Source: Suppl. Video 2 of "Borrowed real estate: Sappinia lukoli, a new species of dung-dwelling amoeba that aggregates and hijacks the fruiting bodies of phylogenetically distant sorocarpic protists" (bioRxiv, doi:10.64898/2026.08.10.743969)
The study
The authors describe Sappinia lukoli, an amoeba (Amoebozoa) isolated from cattle dung, strain SappSF25. They characterise its form, its place in the SSU rRNA tree, its behaviour and its relations with other dung-dwelling protists. It is kept in co-culture with Sorodiplophrys stercorea, a stramenopile whose amoeboid cells aggregate into spore-bearing fruiting bodies.

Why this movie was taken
It is part of the work on how the two species interact. A small piece of 2-day-old culture dung was placed on a 0.34 mm thin pad of OSM agar in a glass-bottom dish, and the agar surface near the edge of the dung was imaged at 20X. There is one panel, with no fluorescent markers described; the exact contrast method for this movie is not stated. One image was taken every 15 s; the printed clock runs from 00 to 15 min over 61 frames. Scale bar 20 µm. The paper does not label individual cells in the frames.

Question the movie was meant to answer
What do S. lukoli and S. stercorea cells do when they share the same agar surface, and what happens if they meet?

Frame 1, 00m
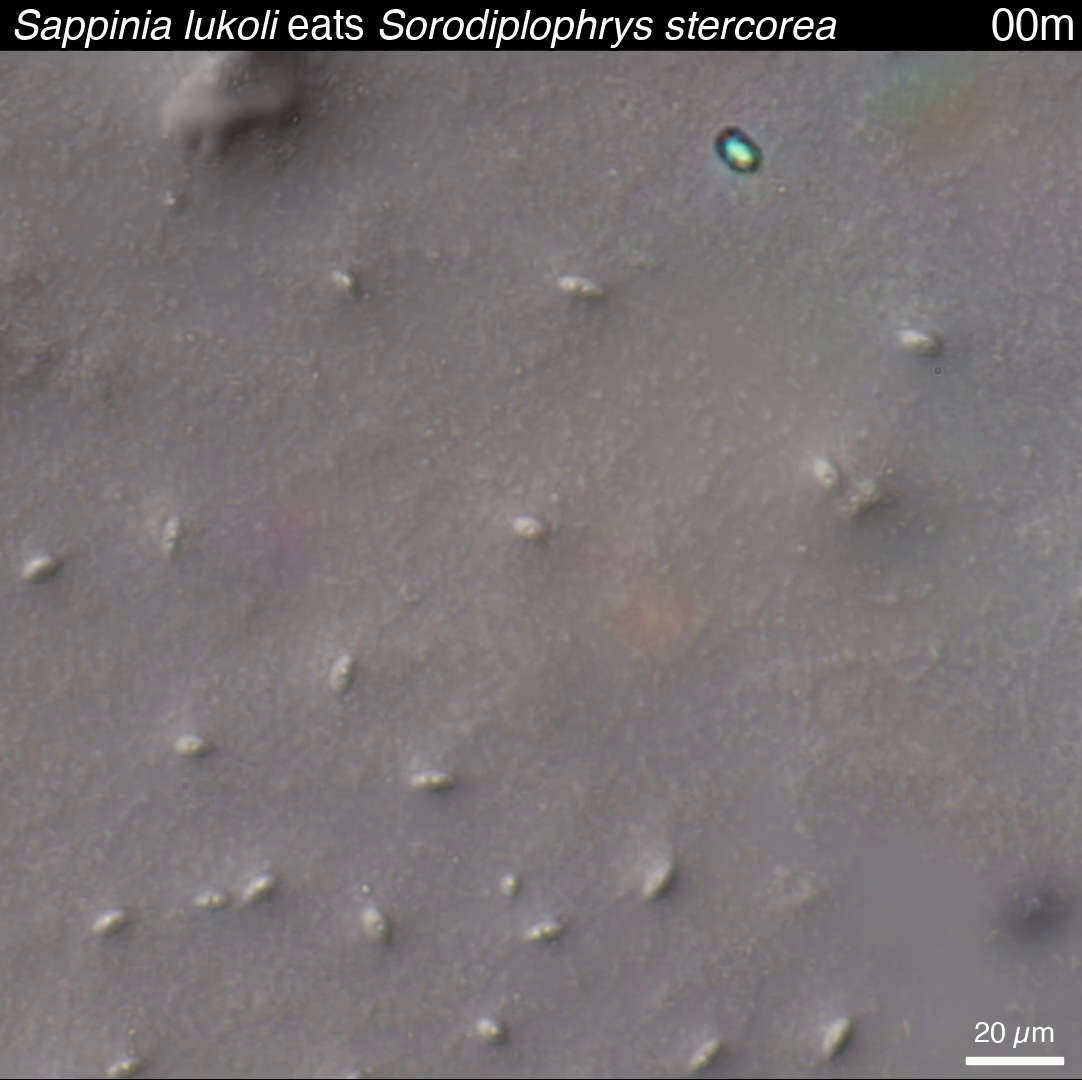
Two dung protists share this agar surface, one a potential predator of the other. The roughly 20 small spindle-shaped cells, each about 6-9 µm long, fit the trophic amoebae of Sorodiplophrys stercorea. In other work, these stramenopiles extend fine thread-like pseudopodia from their poles, carry refractile lipid inclusions, and later crowd together to build spore-bearing fruiting bodies. Here they are mostly solitary, with only a few close neighbours and no mound, so they are dispersed rather than aggregating; their threads are not resolved.

The much larger, smooth-contoured body cut off by the top edge, over 25 µm across, is probably Sappinia lukoli. Sappinia amoebae typically crawl by pushing out a broad, clear, actin-rich front and feed by phagocytosis, wrapping membrane around prey and digesting it in food vacuoles. Such a cell could hold several S. stercorea, so size alone makes engulfment plausible.

The movie tests whether meetings end in avoidance, indifference or capture. The printed title announces feeding, but this frame shows none: the nearest spindle cells lie clear of the large body. One frame cannot show who is moving; the next should reveal whether the presumed Sappinia advances and whether its neighbours react. The highly refractile oval near it is unidentified, possibly a spore or mineral grain.

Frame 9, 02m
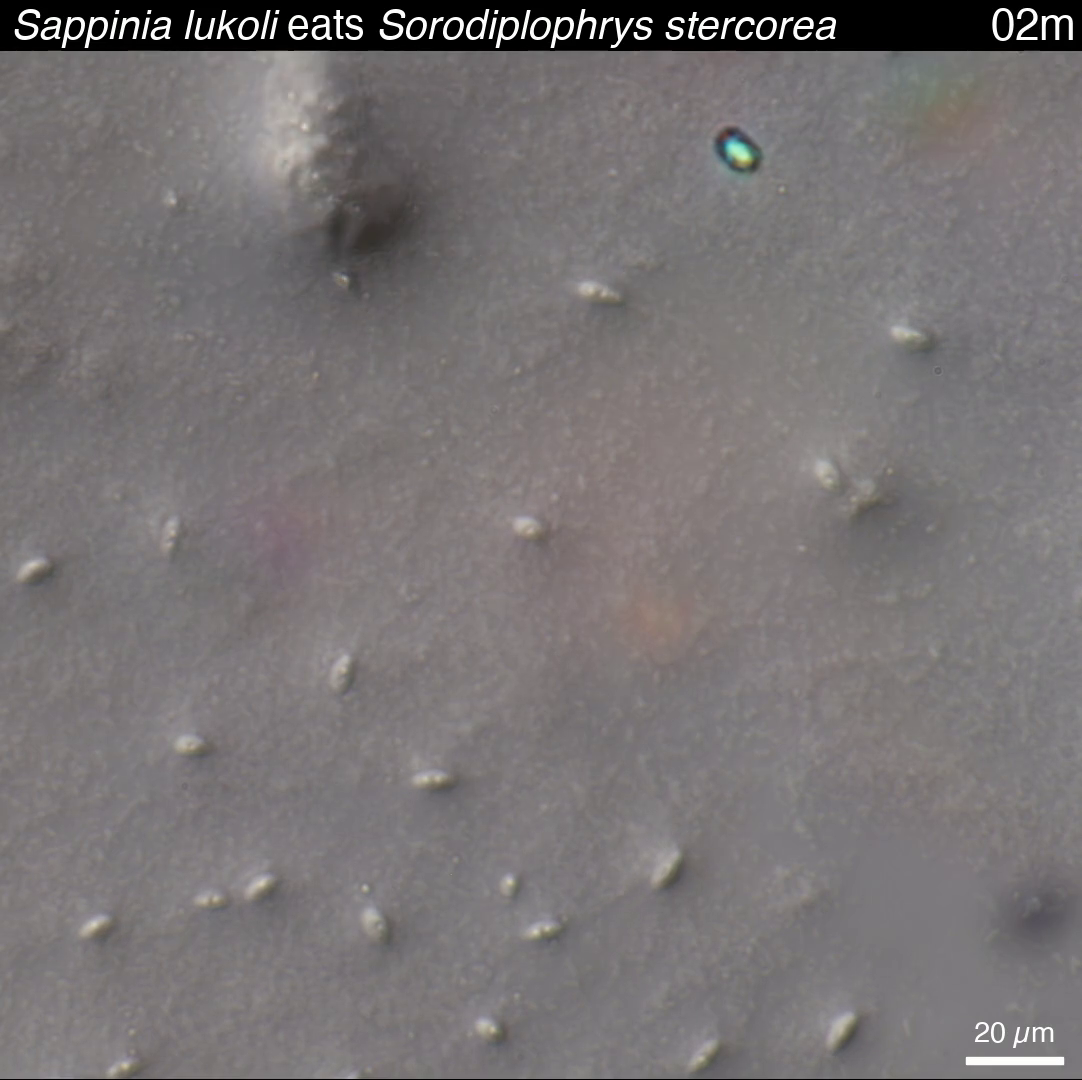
The large amoeba, whose active crawling supports the Sappinia identification, has advanced to within a few micrometres of a small, presumed S. stercorea cell, but has not visibly engulfed it. Its leading edge gains roughly 20 µm in two minutes, though not steadily: it pushes a broad lobe out, draws it back and swings aside, then sends a narrower front to the small cell. Its granule-filled body trails behind a smoother front, as expected if cortical actin assembly extends a clear margin while contraction drives cytoplasm forward. The reorientation could reflect sensing of prey chemicals, but random steering would look the same.

The threatened cell stays put, showing no escape. Elsewhere several spindle cells shift only about 2-4 µm, some along their long axes, fitting slow gliding, while others are still. On this agar the predator is several times faster than its potential prey, so encounters probably depend mainly on where Sappinia goes.

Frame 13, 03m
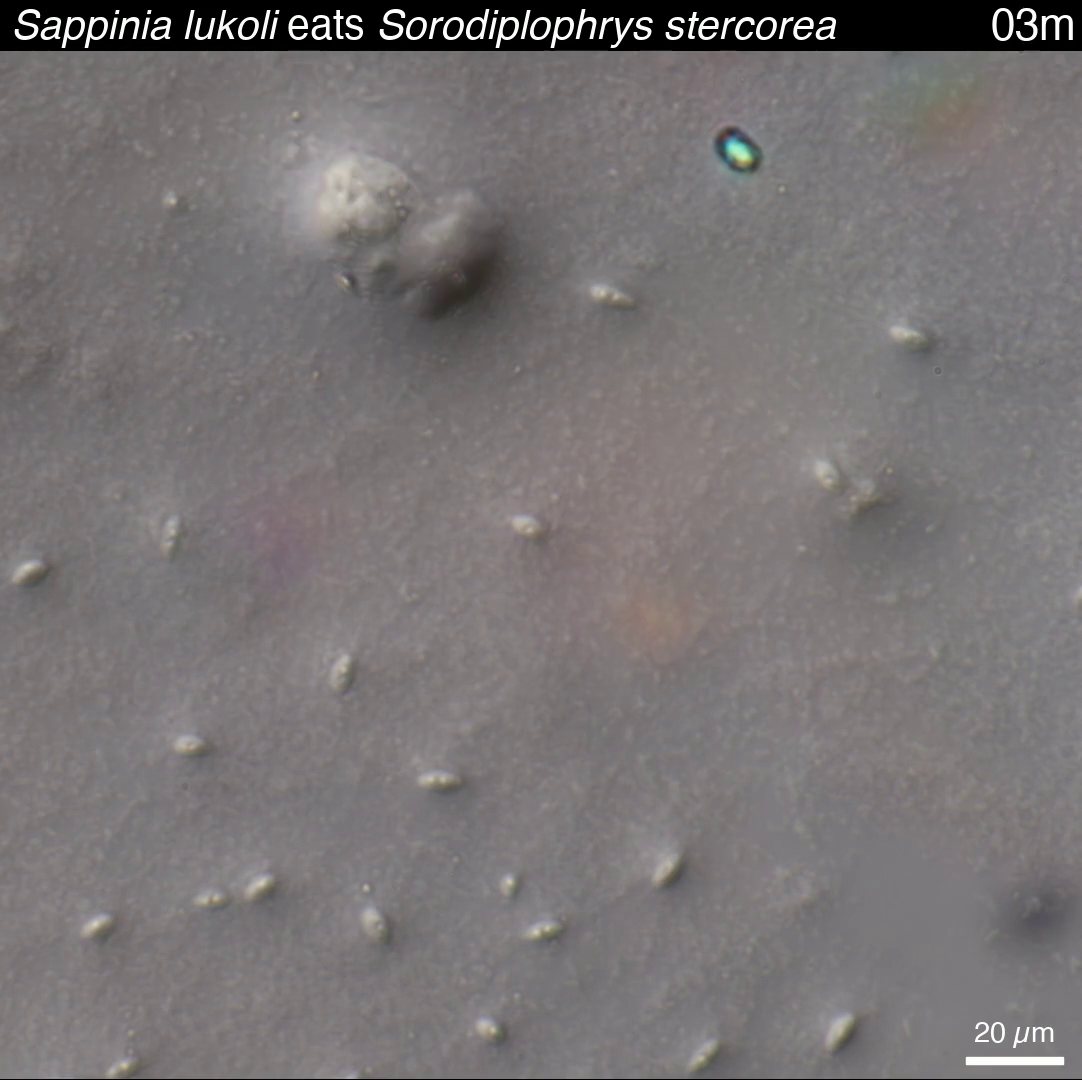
The amoeba, presumed to be Sappinia, reaches the small object in its path but does not visibly engulf it, and then pushes on toward another spindle cell. Its margin touches the object, a lobe spreads beyond it, and the front swings sideways, gaining roughly 15-20 µm in a minute, faster than its earlier average. The whole cell is now in view, about 45 µm long: a granular, rounded rear joined by a narrower waist to a smoother front lobe. This shape fits rear contraction driving cytoplasm into newly extended cortex, though neither force is visible directly.

The object's identity is uncertain. At about 4 µm it is shorter than nearly all the spindle cells and shows no paired inclusions, so it may be debris; a small S. stercorea cell remains possible. Its stillness does not decide the matter, because many spindle cells also stay in place.

The spindle cell now ahead, still nearly 20 µm away, glides about 2-3 µm along its long axis, away from the amoeba. Distant cells also shift a micrometre or so, so this need not be escape.

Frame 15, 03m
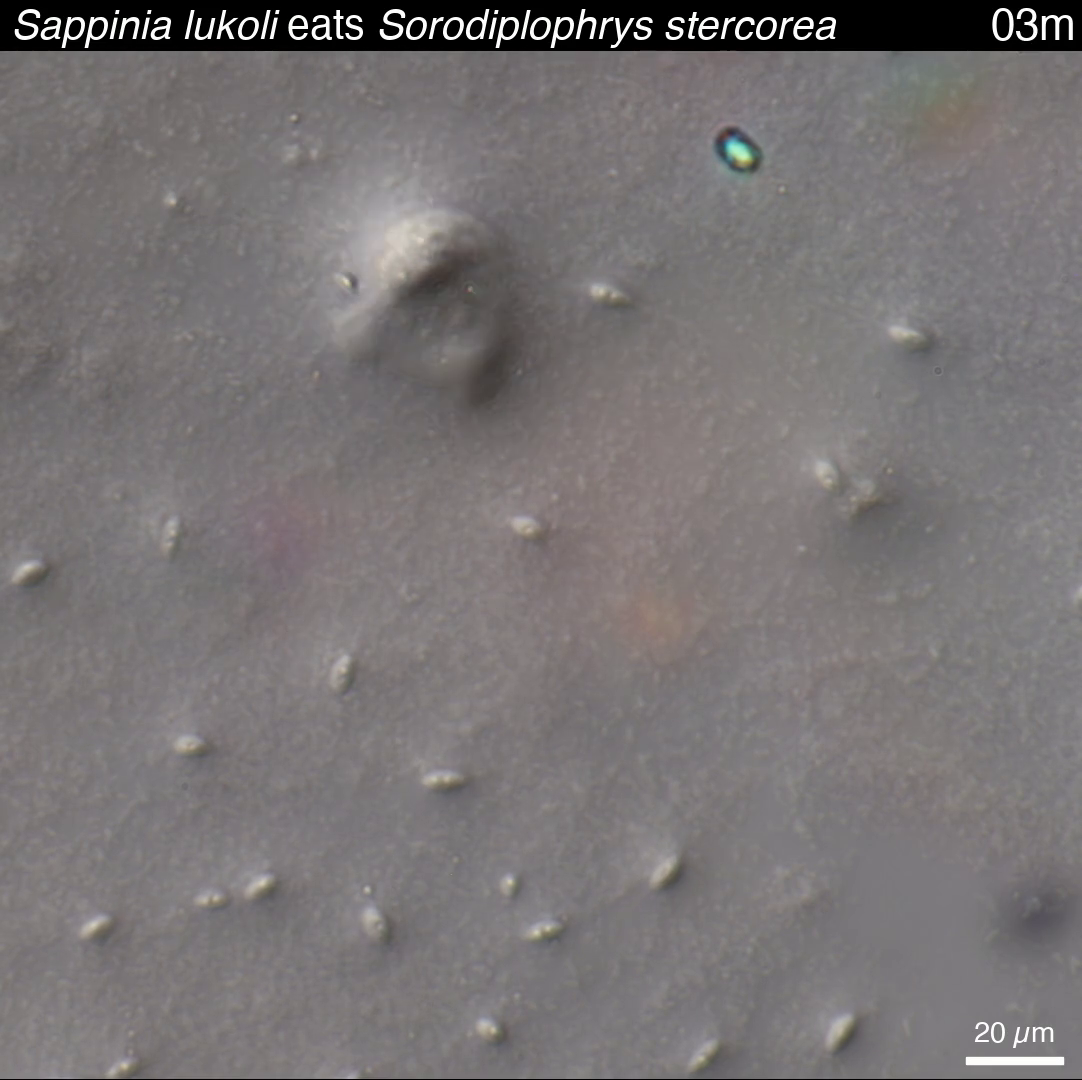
The amoeba, presumed to be Sappinia, crawls past the small object it touched and leaves it outside the cell, uneaten and in place. Ignoring a non-food particle and failing to hold a small cell would look the same here, so the object stays unidentified.

Over about 30 seconds both ends advance some 15-20 µm at a fairly even pace, roughly twice the earlier speed. The granular rear closes on the front and the waist disappears, leaving a tall dome behind a broad, smoother lobe at least 30 µm wide. Probably actin assembly spreads that lobe over the agar while actomyosin contraction pulls the rear along.

The front has swung away from the spindle cell that seemed to be its target, which argues against steady homing on it. That cell, now about 15 µm from the amoeba's flank, drifts less than 1 µm and no longer moves away, so escape also looks unlikely. A second presumed S. stercorea, about 25 µm beyond the new front, lies closer to the amoeba's present course and stays still. No capture is visible yet.

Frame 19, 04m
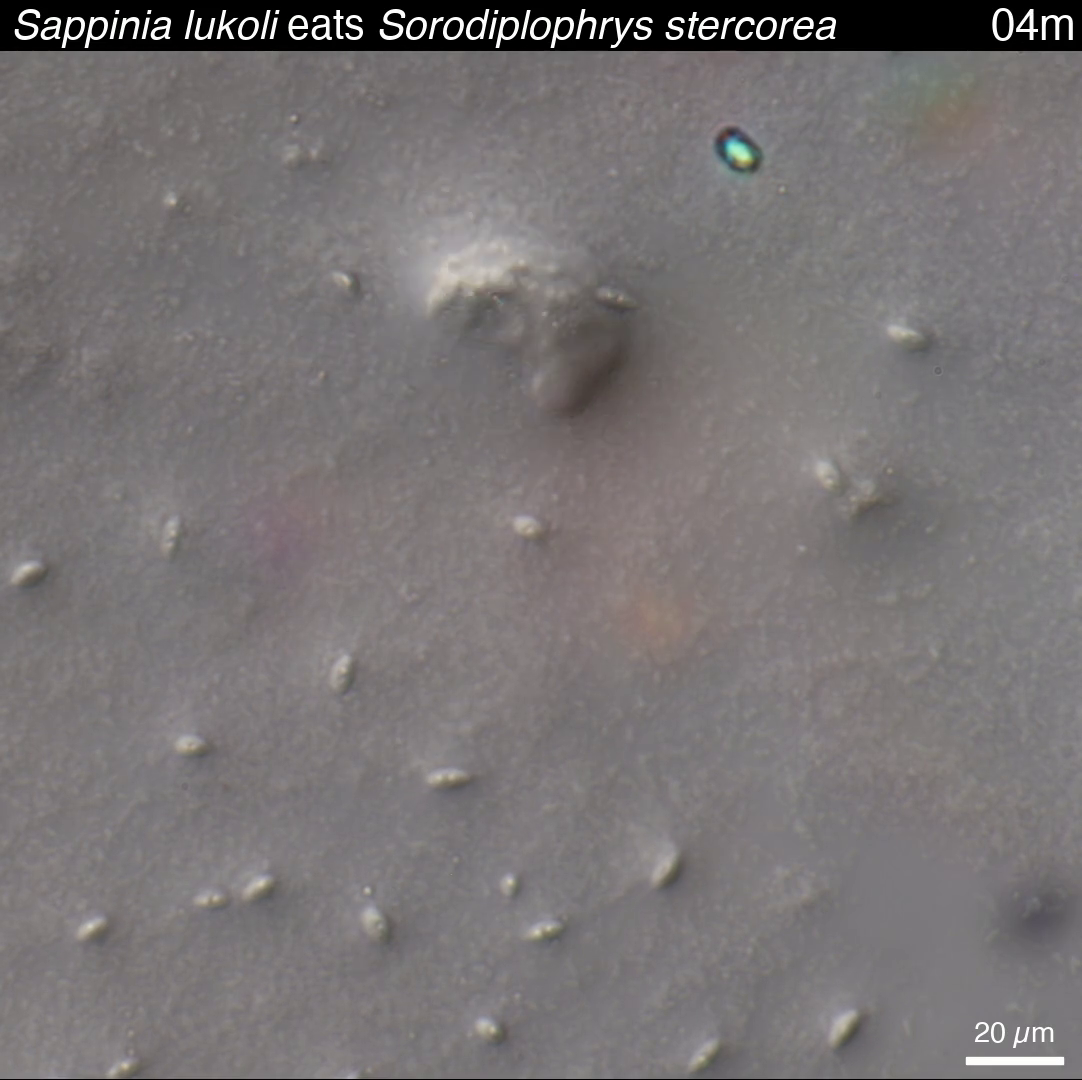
The amoeba has made its first contact with a presumed *S. stercorea* cell, but capture is not yet visible. It first pulls back its broad front and spreads two arms. It then drives one arm about 12 µm to the spindle cell within 15 s, and the tip comes to lie against and partly over that cell. The opposite arm then withdraws by roughly 20 µm as the contacting side pushes out a new lobe past the prey. One arm probably won the competition for actin assembly while contraction emptied the other.

The last note discounted this spindle cell as a target too soon. The turn could be chemical sensing, though chance contact by one of two exploratory arms would look the same.

The spindle cell shifts only about 1 µm and does not flee. Its outline remains visible at the amoeba's margin, so it may be adhering, partly overlapped or in an early phagocytic cup; no closed food vacuole is seen.

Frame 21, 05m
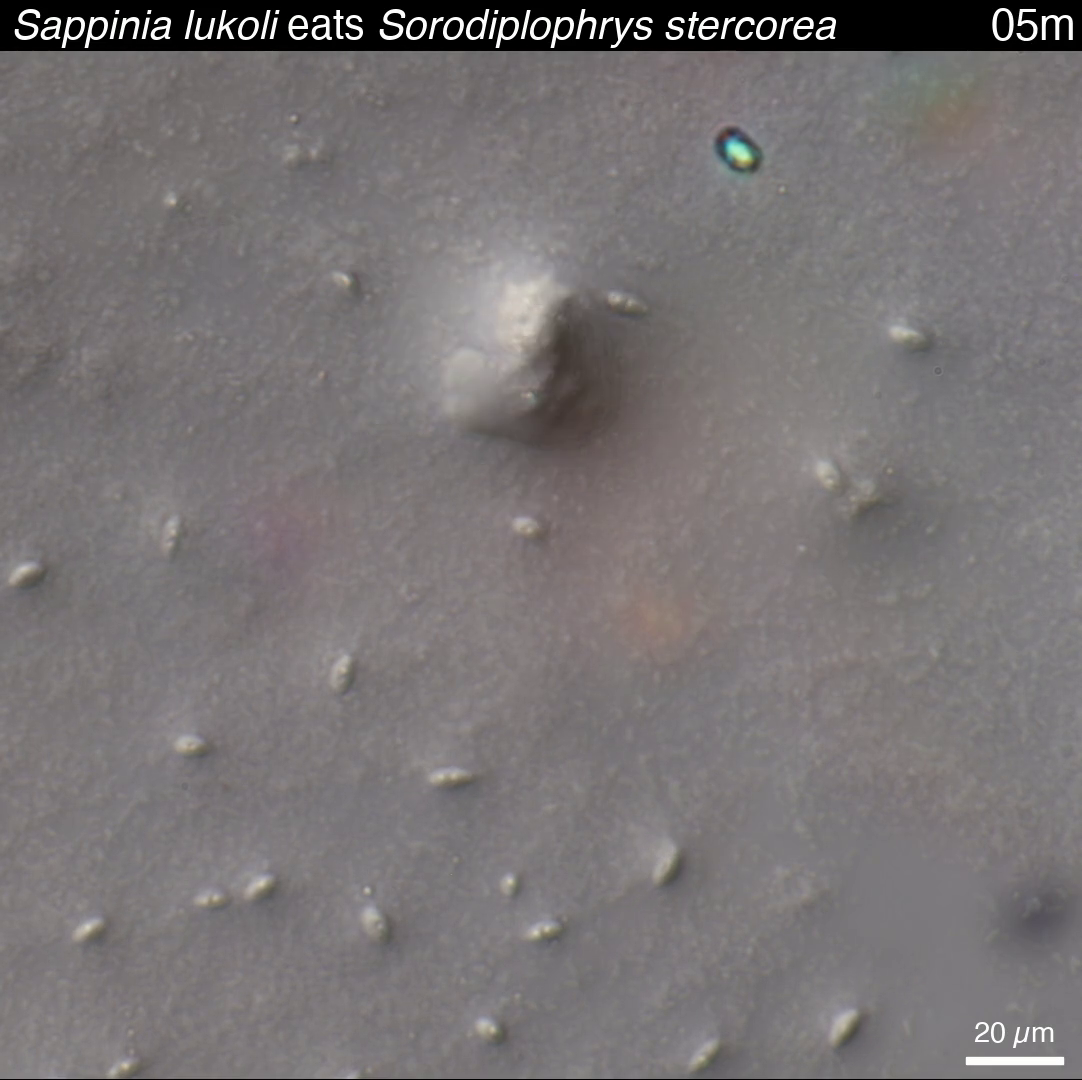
The amoeba lets its first presumed *S. stercorea* go uneaten, so the possible early phagocytic cup in my last note did not lead to capture. Over about 30 seconds the granular rear gathers into a compact dome and pulls away, leaving the spindle cell outside, its outline and refractile inclusions intact, several micrometres from the amoeba's margin. The contact may have been only passing overlap, or receptor binding too weak to trigger engulfment; these frames cannot separate the two.

The spindle cell shifts about 2 µm along its long axis, away from the amoeba. That could be gliding or a tug as the amoeba's surface detached, and it is too little to count as escape.

The front first extends several micrometres, then swings sideways as a smooth lobe spreads about 10 µm on the opposite flank, probably because actin assembly has moved there. Another spindle cell, stationary, now lies roughly 15 µm ahead.

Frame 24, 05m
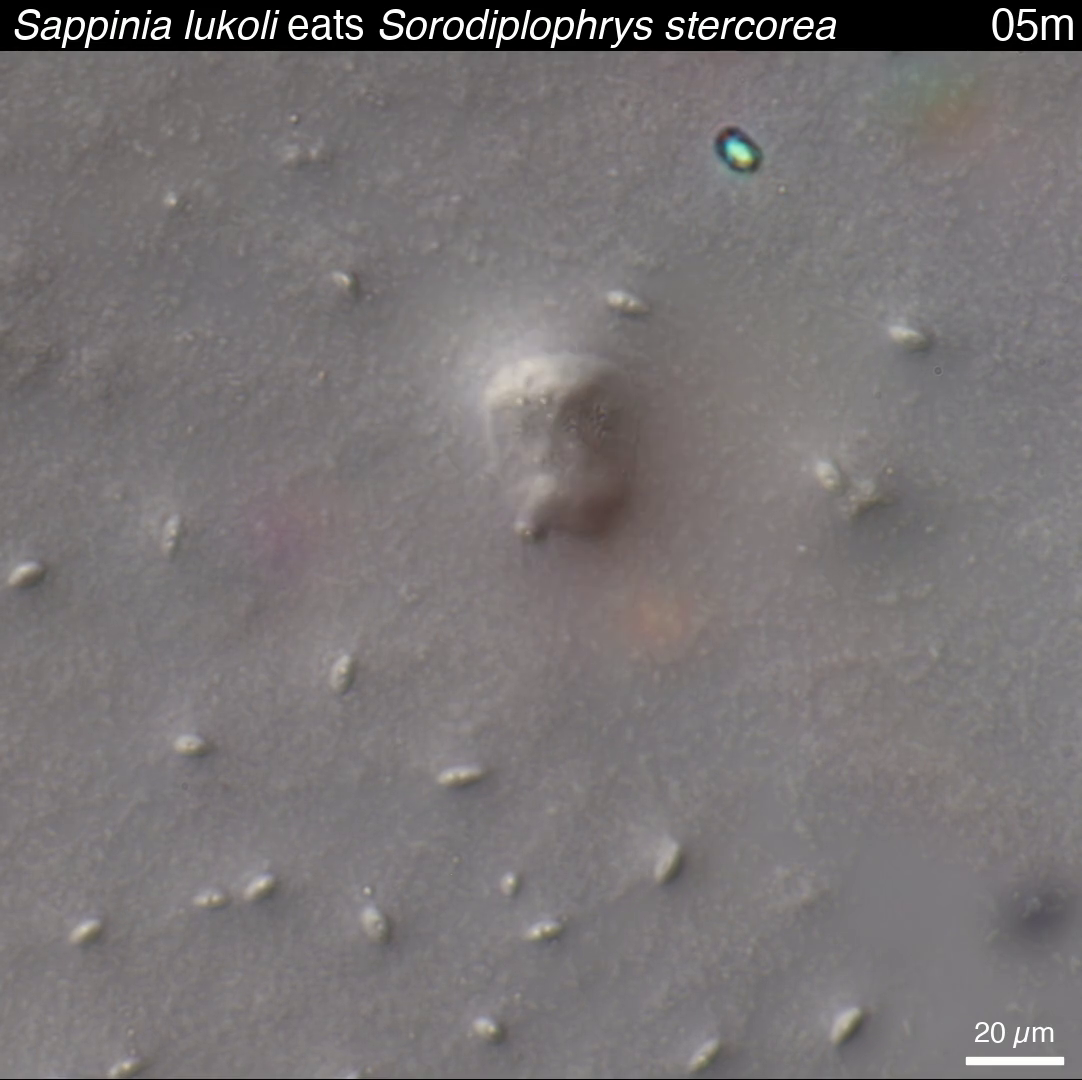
The amoeba reaches a second presumed *S. stercorea* and partly covers it, but engulfment is not yet visible. Its front does not head straight there. A smooth lobe on one flank enlarges, then another spreads on the opposite flank. Next, a narrow projection forms between them toward the spindle cell, and in the last 15 s both side lobes shrink as the front advances. Probably actin assembly shifted from the flanks to this middle front while the contracting rear, which moves up about 15 µm over the interval, pushed cytoplasm into it. Late narrowing onto the prey hints at short-range sensing, though chance competition among lobes could produce it too.

The spindle cell stays in place as the front closes in. Less of its outline now shows beside a small raised part of the amoeba's margin, which could be an early phagocytic cup or simple overlap. The first contact looked similar and failed. That earlier cell remains intact behind, while a distant one glides about 2 µm along its long axis.

